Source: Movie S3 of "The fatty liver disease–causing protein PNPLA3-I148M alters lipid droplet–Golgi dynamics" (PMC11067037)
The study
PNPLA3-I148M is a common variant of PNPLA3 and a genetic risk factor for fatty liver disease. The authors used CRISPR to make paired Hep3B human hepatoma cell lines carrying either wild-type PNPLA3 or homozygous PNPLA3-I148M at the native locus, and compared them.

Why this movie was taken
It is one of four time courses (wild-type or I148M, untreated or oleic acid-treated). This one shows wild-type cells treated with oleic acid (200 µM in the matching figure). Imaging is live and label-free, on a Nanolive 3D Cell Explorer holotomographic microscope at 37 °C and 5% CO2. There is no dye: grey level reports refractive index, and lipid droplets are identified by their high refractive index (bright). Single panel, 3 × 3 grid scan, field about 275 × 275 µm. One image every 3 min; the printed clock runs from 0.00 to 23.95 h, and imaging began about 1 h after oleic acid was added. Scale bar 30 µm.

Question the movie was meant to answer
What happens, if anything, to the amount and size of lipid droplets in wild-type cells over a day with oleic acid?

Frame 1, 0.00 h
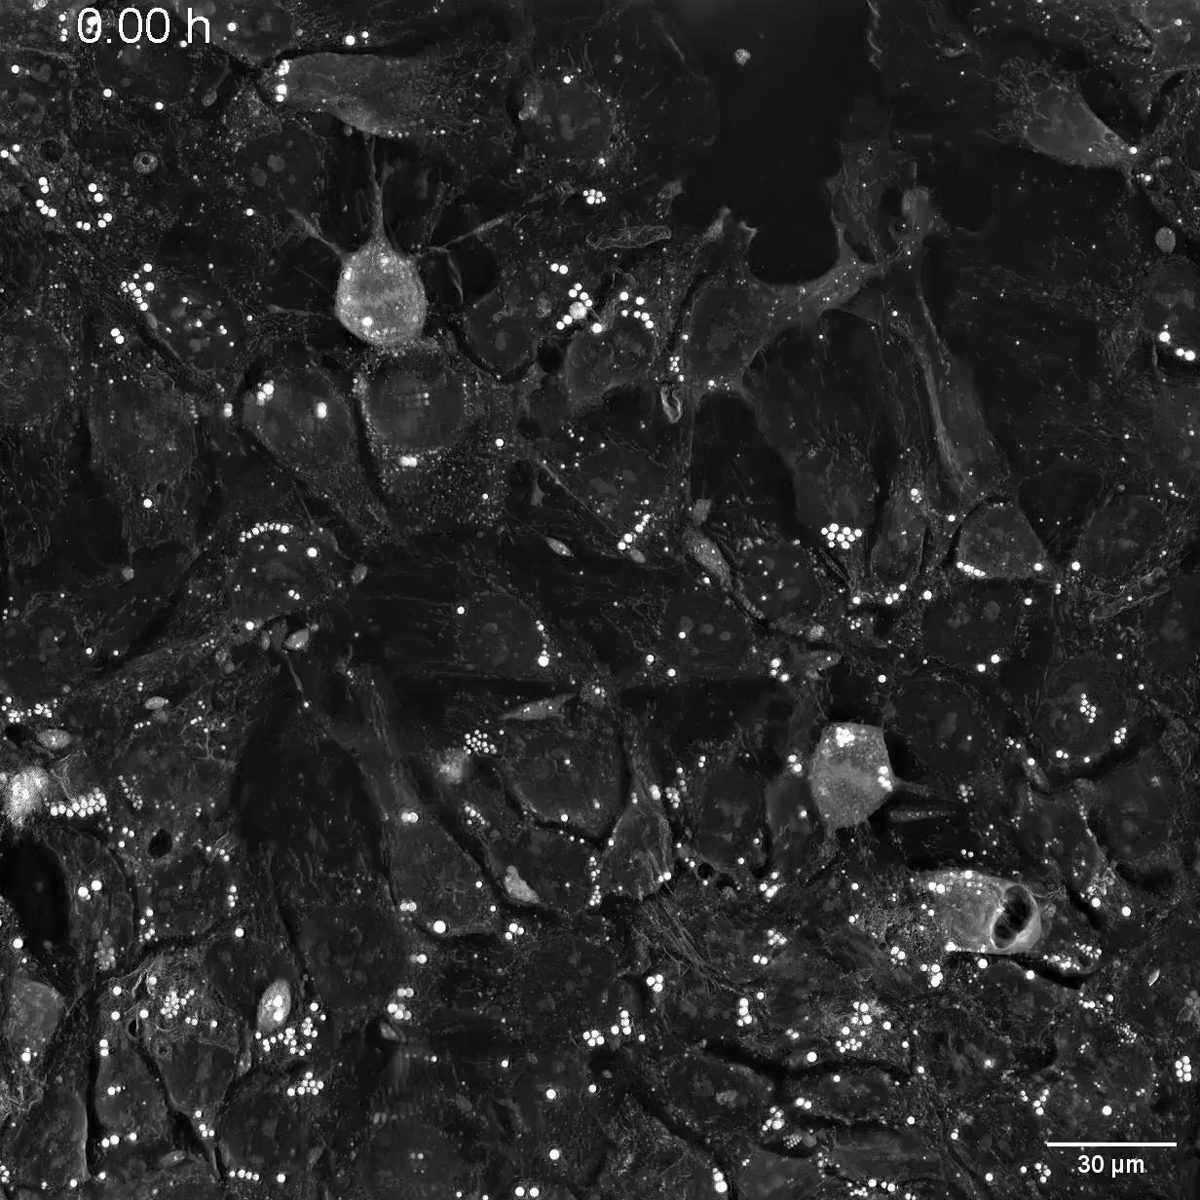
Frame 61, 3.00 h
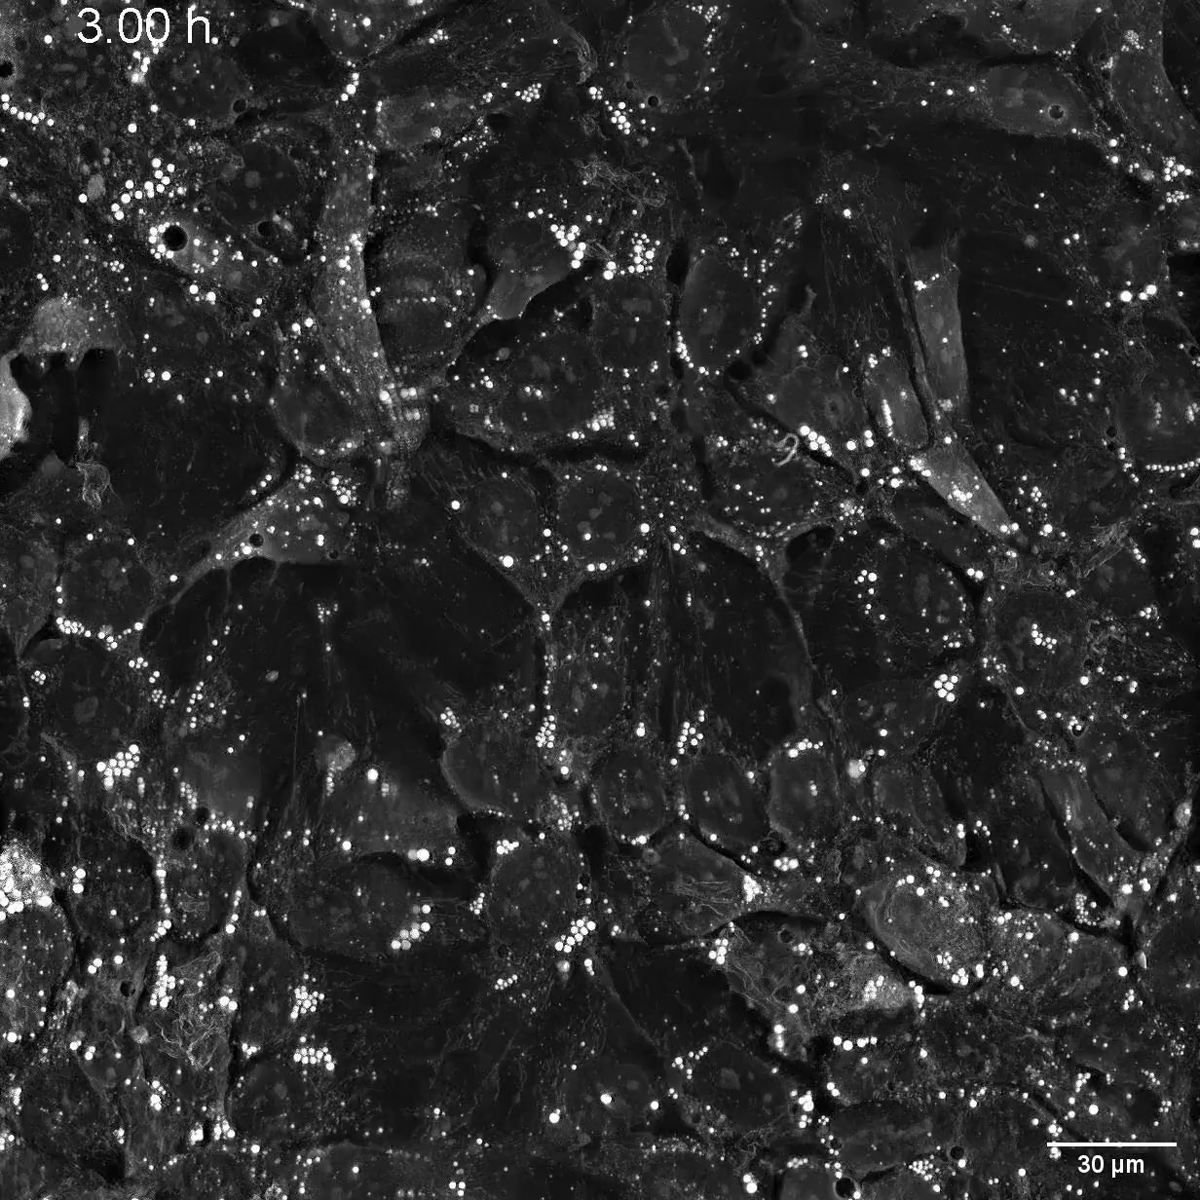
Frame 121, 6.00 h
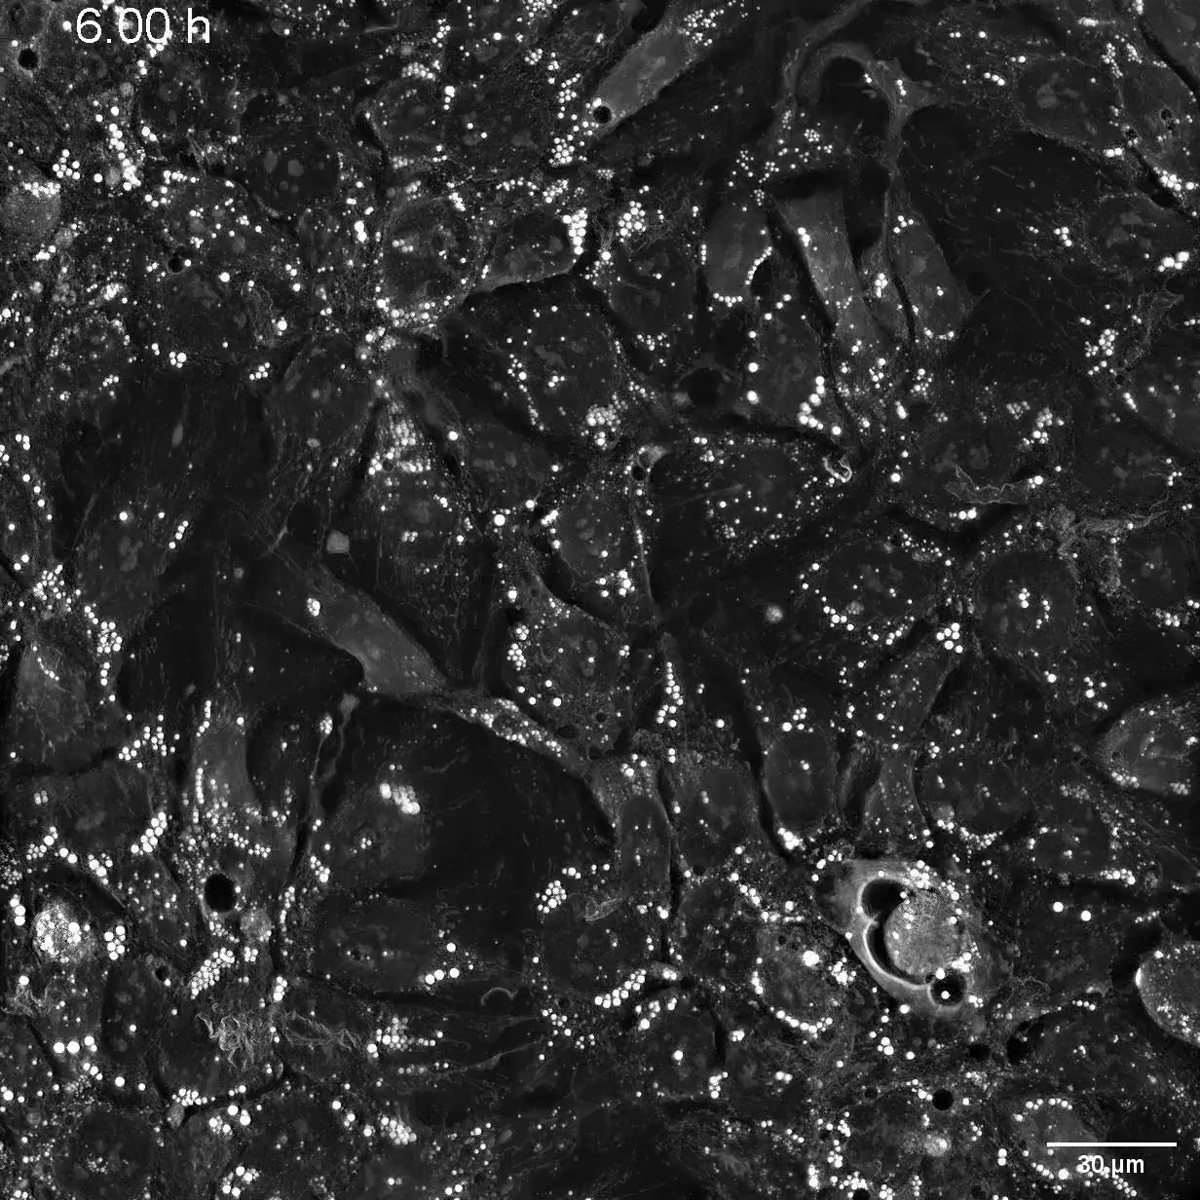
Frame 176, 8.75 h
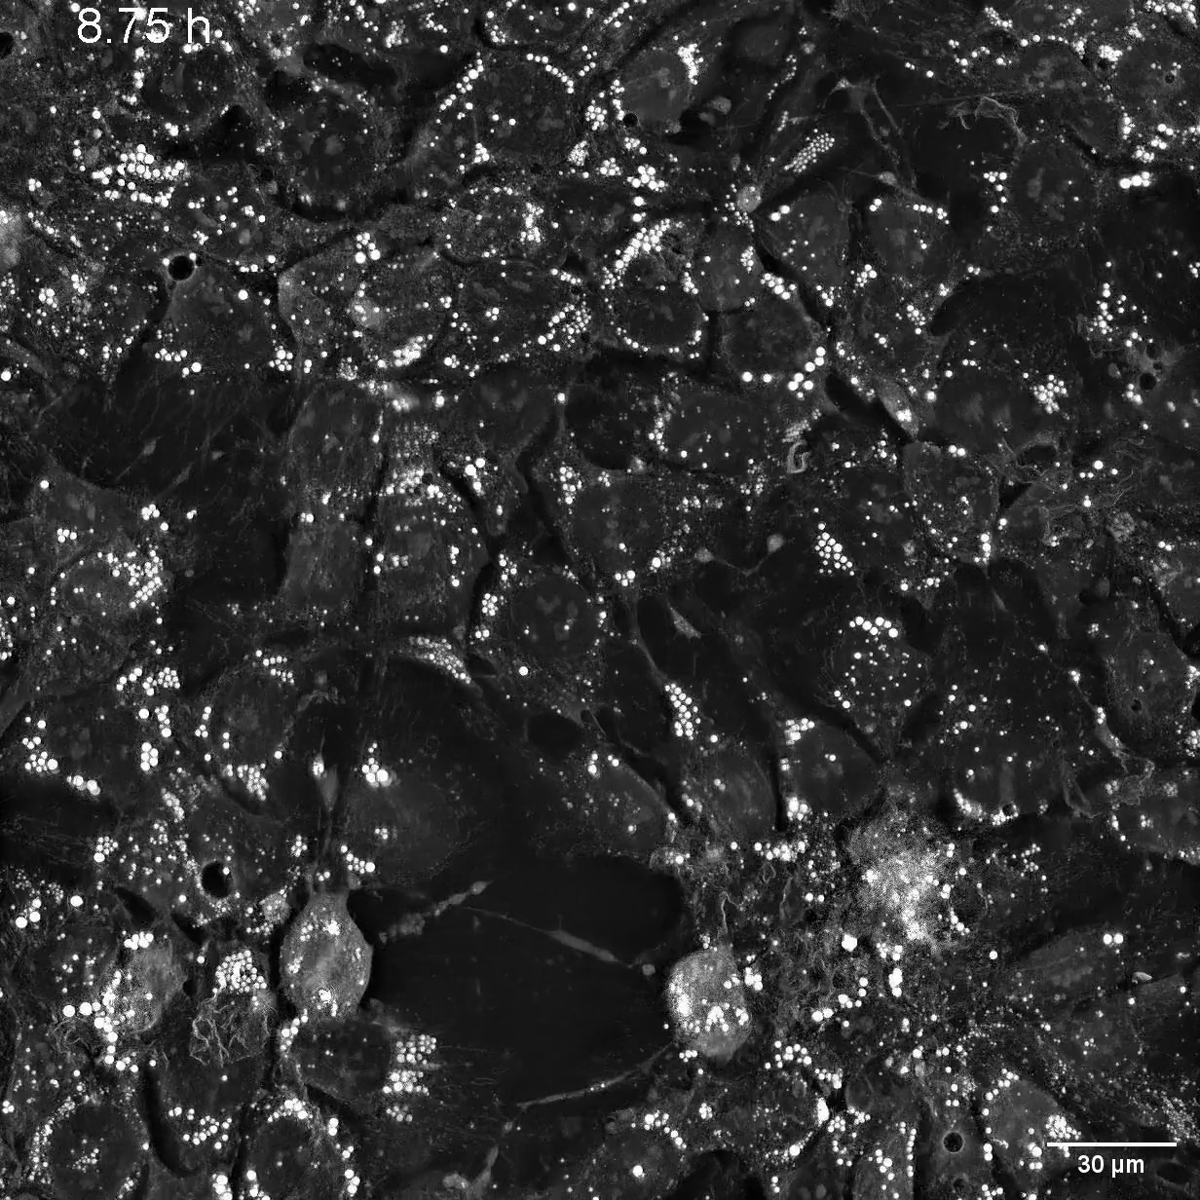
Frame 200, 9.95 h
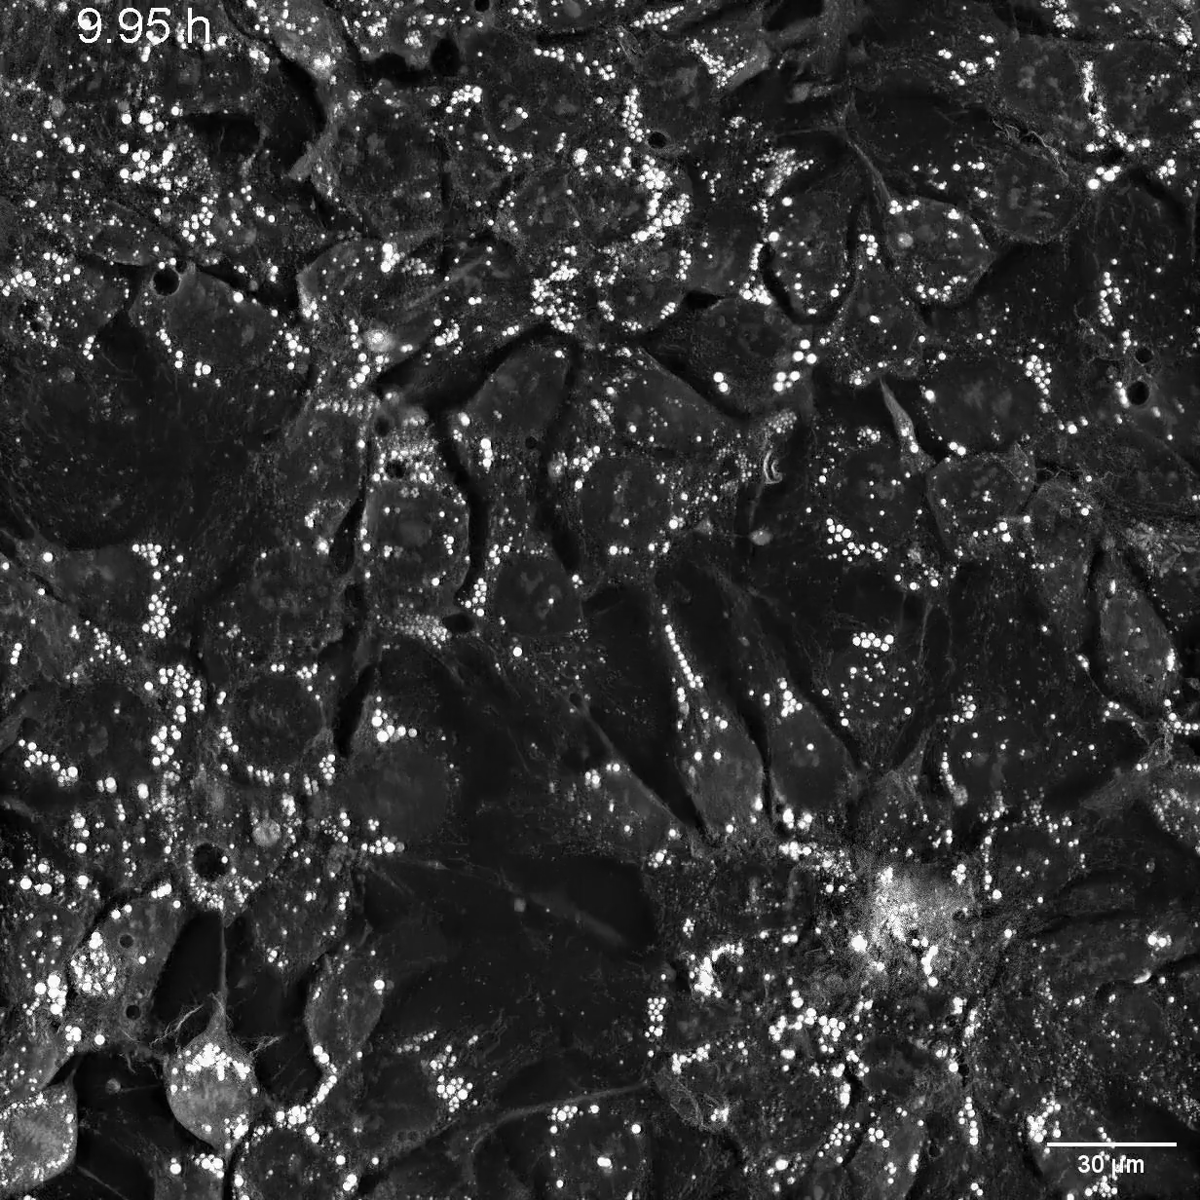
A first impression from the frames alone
Vacuolation and the dense remnant may be one day-long episode at a single site. Seen: a dense cell with vacuoles at 0–0.7 h lies at nearly the same place as the dense cell of frames 55–96, the crescent vacuole of frames 110–151, the granular mass of frames 165–247 and the compact bodies of frames 274–336. Unusually granular, hazy cytoplasm with a star-like or streaked bright centre remains there at frames 407–480. The notes treat the early and later vacuolated cells separately and stop following the remnant after about 14 h. Inference: one cell or neighbouring pair may have vacuolated twice about 5–6 h apart, with the remains held inside a living host until the end. Repeated failed engulfment, slow entotic degradation, or stress with incomplete recovery could each produce this.

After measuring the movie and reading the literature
Two neighbouring cells, not one, formed the vacuoles
In one spot of one movie, two vacuole episodes that looked like one cell relapsing began in two different neighbouring liver cells; the second looks like one cell inside another, and its remains cannot be followed reliably to the end of the day.

The first reader proposed that a vacuolated cell at the start, a cell-in-vacuole structure at 5-7 h and a hazy remnant to 24 h are one episode. The structures are all there, but closer sampling breaks the chain twice. Everything below concerns one site; depth sections and markers, which would test uptake and death, are not available.

The first break is early. Dense vacuolated cell A sits to the right of a flatter granular neighbour, B. A's large vacuole closes by about 1 h, a small pocket lasts to about 1.9 h, and A re-spreads with its own nucleus-like outline. A and B give separate haze peaks, 16-24 µm apart, in 12 of 13 sampled frames between 0.25 and 3.25 h; the exception is frame 51, where A is too faint for the threshold. By 1.65 h B already shows an oval body inside a cap with a double contour. The crescent of 4.7-8 h opens in B. So it began in a different cell, the first reader's own refutation criterion. However, A slides over, under or into B at 3.5-4.3 h, shortly before B's gap opens, and I cannot follow A afterwards. Uptake of A is possible and untested.

The second event is clear in form. A round body of about 17 µm lies free in a dark space inside a bright rim, divides into two masses, and the space collapses by 8.05 h into a granular mass. Cell-in-cell is the likeliest reading; a single stressed cell with perinuclear vacuoles remains a serious rival, since the gap starts as small pockets.

The second break is at 12.5 h. The granular mass falls to near-surrounding haze within three frames, and a round body appears abruptly at 13.3 h, suggesting movement in depth. Later there are two bodies, a ring-like body and a dividing neighbour, and the late haze peak lies about 38-40 µm lower. In the first reader's favour, the site stays unusually hazy to the end (about 1% of other boxes as high). But untreated S2 has a hazy mass in all 16 sampled frames with no crescent seen first, and S1 has dense bodies beside long-lived vacuoles. The full sequence was seen in 0 of 3 other movies, and no link to oleic acid can be drawn.

The source paper's text passages, Fig. 1 and Appendix search do not report the site. Entosis in Hep3B is known, with degradation of about 10 h; long-lived debris and inner-cell escape are known elsewhere, as is tomography of persistent dark vacuoles. What remains is one probable, ordinary cell-in-cell beside a recovering vacuolated cell.

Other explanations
1. One cell vacuolating twice (first reader's lead version). Against: A and B distinct in 12 of 13 sampled frames before the second gap, and by eye. Under 5%.

2. A was taken up by B, or wrapped B, at 3.5-4.3 h and so triggered the second vacuole. For: A's outline and droplets overlap B's right edge at frames 70-86, B then gains a droplet chain there and becomes denser, and the gap opens 0.5-1 h later. Against: B's inner contour came earlier; overlap in one plane can be sliding. About 30%, not excluded; a pair episode rather than a relapse.

3. B is one stressed cell with perinuclear vacuoles. For: pockets first appear around a nucleus-like body (frames 94-105). Against: at frames 131-136 the body lies free and splits into two masses. About 30-35%.

4. The late haze is cell pile-up or debris outside the slice. For: loss and return within minutes, fan-like striations, site movement, and a hazy mass with no crescent seen first in untreated S2. Against: the site stays among the haziest few percent of boxes throughout. About 60% for frames 407-480.

5. Mosaic or splice artefact. Against: no flagged frames; structures deform like cells. Under 3% for the main events; reconstruction streaks may colour the late star.

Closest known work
Nearest: PMC10787830 (opened, passages), entosis in Hep3B, the same line, after starvation, matrix detachment or Rnd3 loss. Degradation starts about 2 h after internalisation and takes almost 10 h; inner cell round and dense in a large vacuole, host nucleus crescent-shaped. Same: line, morphology, hours-scale loss. Differs: labelled, induced.

PMC5624876 (opened, passages): five entosis stages in A431 and MCF7, about 1, 7, 3, 3 and over 24 h; host flattens again with debris visible; 4 of 13 inner cells exit. Same: long-lived debris. Differs: other lines and methods.

PMC10669708 (opened, passages): optical diffraction tomography of MCF7 cell-in-cell; empty vacuoles last 12-15 h and shrink over a further 15 h, host survives. Same: label-free contrast, dark vacuole. Differs: doxorubicin-senescent cells, fixed imaging in the part read.

PMC7822940 (opened, passages): acidification, death and degradation in cell-in-cells; no label-free data.

Left as new: only a single unlabelled, 3-min-interval example in oleic acid-treated Hep3B, beside a separate recovering vacuolated cell.

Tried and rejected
- Greedy haze tracking from frame 100 to 480 gives a superficially continuous path, which speaks for the first reader, but it crosses the 254-266 gap and hops between bodies, so it was not taken as identity.
- An automatic detector of dark cavities found the known crescent (main frames 121, 133) but missed the obvious first vacuole at frame 1 and returned many ordinary vacuoles and cell gaps; it fails as a control, so no counts or absences rest on it.
- Site haze as proof of a remnant: significantly high, but equally expected of pile-up.
- Splicing: not supported.
- A link to oleic acid: not testable from one event; partial analogues occur in untreated S1 and S2.

